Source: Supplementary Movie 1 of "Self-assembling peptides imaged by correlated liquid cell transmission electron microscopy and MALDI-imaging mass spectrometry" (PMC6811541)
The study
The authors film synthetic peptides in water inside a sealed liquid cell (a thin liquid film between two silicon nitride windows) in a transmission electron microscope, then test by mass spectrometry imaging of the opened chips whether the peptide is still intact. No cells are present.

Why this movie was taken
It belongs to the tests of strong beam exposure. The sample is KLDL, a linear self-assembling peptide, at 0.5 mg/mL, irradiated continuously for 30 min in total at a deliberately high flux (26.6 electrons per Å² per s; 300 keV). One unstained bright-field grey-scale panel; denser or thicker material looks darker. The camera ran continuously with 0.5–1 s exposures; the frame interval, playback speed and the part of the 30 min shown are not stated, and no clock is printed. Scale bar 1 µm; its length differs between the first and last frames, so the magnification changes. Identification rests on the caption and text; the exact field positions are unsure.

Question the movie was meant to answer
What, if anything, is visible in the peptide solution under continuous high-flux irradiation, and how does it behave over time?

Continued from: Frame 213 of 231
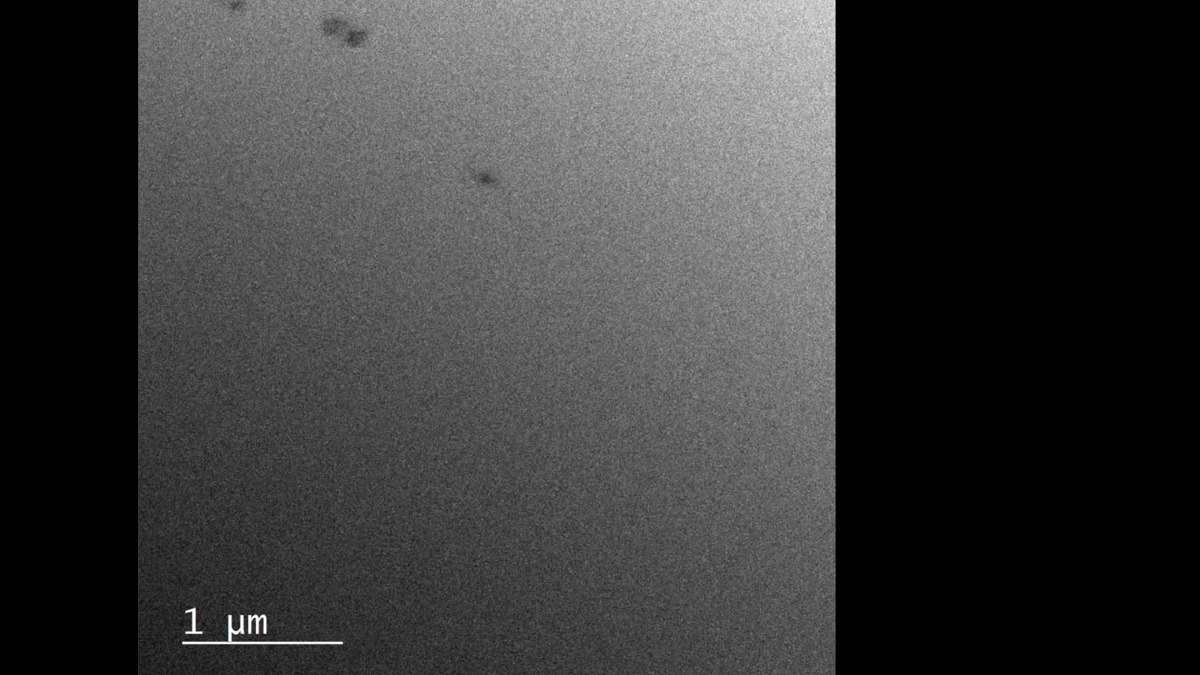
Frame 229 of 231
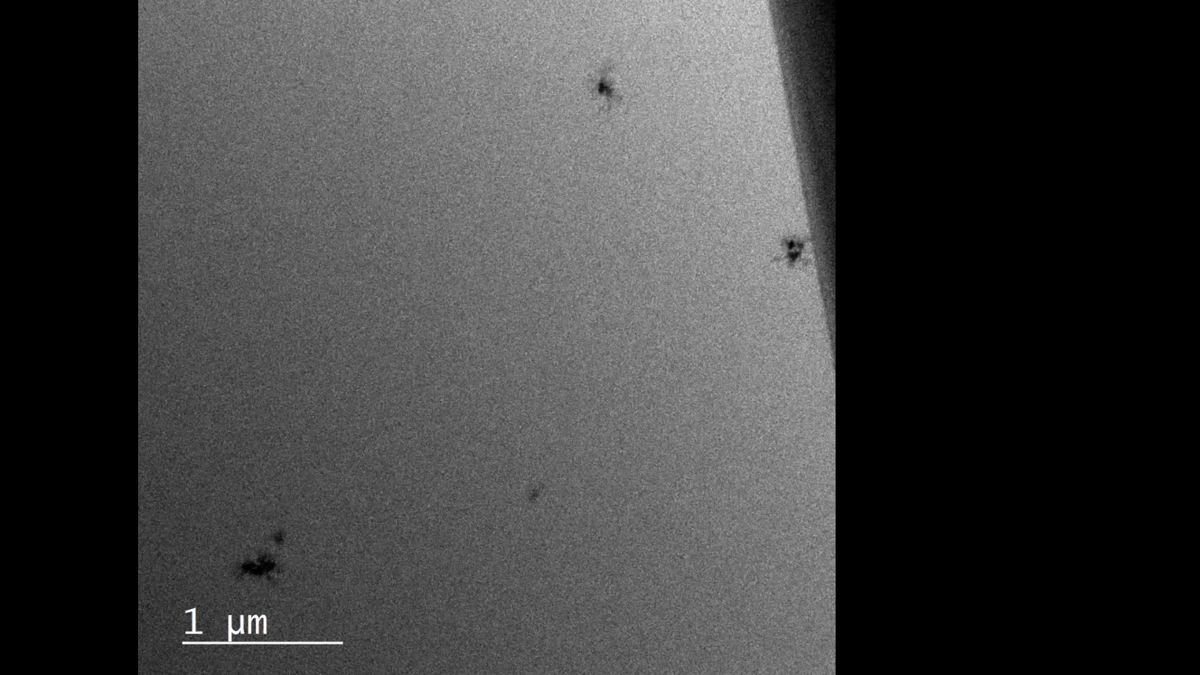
The stage has moved to a different stretch along the window border, where the aggregates show the same core-and-arm construction in sharper focus. The spacings here do not match the star, cluster and third-body group, so this is probably a different set and says nothing about whether the mover is still stuck. The bodies first shift together by nearly 1 µm in total, then hold within about 20 nm alongside the border, as expected for window-attached material.

The body beside the border consists of three or four dense lobes, and the largest, about 250 nm wide, keeps a small companion roughly 230 nm away without merging. The uppermost has a compact core in a pale fringe of arms about 300 nm across. Such arms, probably fibrils, persist with only minor flicker, which favours real structure over motion smear. A substantial aggregate sitting right at the border weakens my idea that thin liquid explains sparse deposit. No growth, fusion or dissolution is evident under the beam, but intact form still does not prove intact peptide.

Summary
KLDL peptide in water probably clumps into dense cores with short arms that stick to a window. Related peptides stack into β-sheet fibres, but this movie cannot show chemistry. Only frame numbers mark time. Blanks before frames 83 and 162, held images (frames 75–81, 158–164, 196–202) and a repeated view at frame 165 hide some time and dose.

About twenty bodies, mostly 100–200 nm, are present from frame 1. Through frame 83 most stay in place, while a few swing or roam by 50–100 nm and soft edges rearrange. Between frames 89 and 98 the stage moves about 4 µm, carrying at least nine of these bodies along with new neighbours. Frames 112–145 survey a patchy deposit out to a window corner. The bodies' shared travel with the border shows that most are surface-attached. One doublet rocks back and forth during frames 147–169, and a fainter body nearby turns and creeps. Closer views at frames 176–177 show clumps of smaller, unfused units. Between frames 177 and 206 the faint body wanders, then rests by frame 209. Frame 229 shows a probably different set with multi-lobed cores and arms. No growth, fusion or dissolution is clearly visible.

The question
The movie answers this partly. Compact, ragged aggregates are visible everywhere surveyed (frames 1, 112, 158, 176, 229), with no resolved long fibres or network. Under irradiation they mostly stay anchored, rock or pivot, and keep their form. Those followed from the first field into the overlapping one (frames 1–111) show no clear gain or loss. One body wanders (frames 177–206). Apparent changes in size, sharpness or number largely follow focus, magnification and stage moves.

The movie does not show whether the beam made the aggregates: they exist at frame 1, with no unirradiated comparison, and prior doses are unknown. No single site is demonstrably followed for 30 minutes. Stable shape cannot prove intact peptide, and dispersed thin fibrils could be invisible.

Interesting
First, one body reorients and creeps (frames 154–169), then wanders and pauses (frames 177–209), while its neighbours stray by no more than about 40 nm. This could mean weak, repeatedly broken adhesion, a slack tether, or beam-driven release; other particles near silicon nitride windows are also held intermittently at trapping sites [PMC13235647]. I am confident of the motion, not its cause. Tracking many bodies at several fluxes and on differently charged windows would test this.

Second, several bodies are clusters of dense lobes with arms (frames 158, 176, 229). In one, the lobes draw from about 77 to 64 nm apart (frames 177–209) without closing the gap. Small units may associate without fusing, with fibrils at their edges. I am fairly sure of the lobes and moderately sure of the arms; their peptide identity is unproven. Cryo-EM, a β-sheet-binding dye and a peptide-free control would help.

Third, the deposit is patchy: dense at frame 112, sparse near the corner at frame 158, yet with substantial bodies by the border at frame 229. Settling, uneven adsorption or prior dose could explain it. I am sure of the unevenness and unsure of its cause. Low-dose mapping of whole windows before and after irradiation, with liquid thickness measured, would separate these.

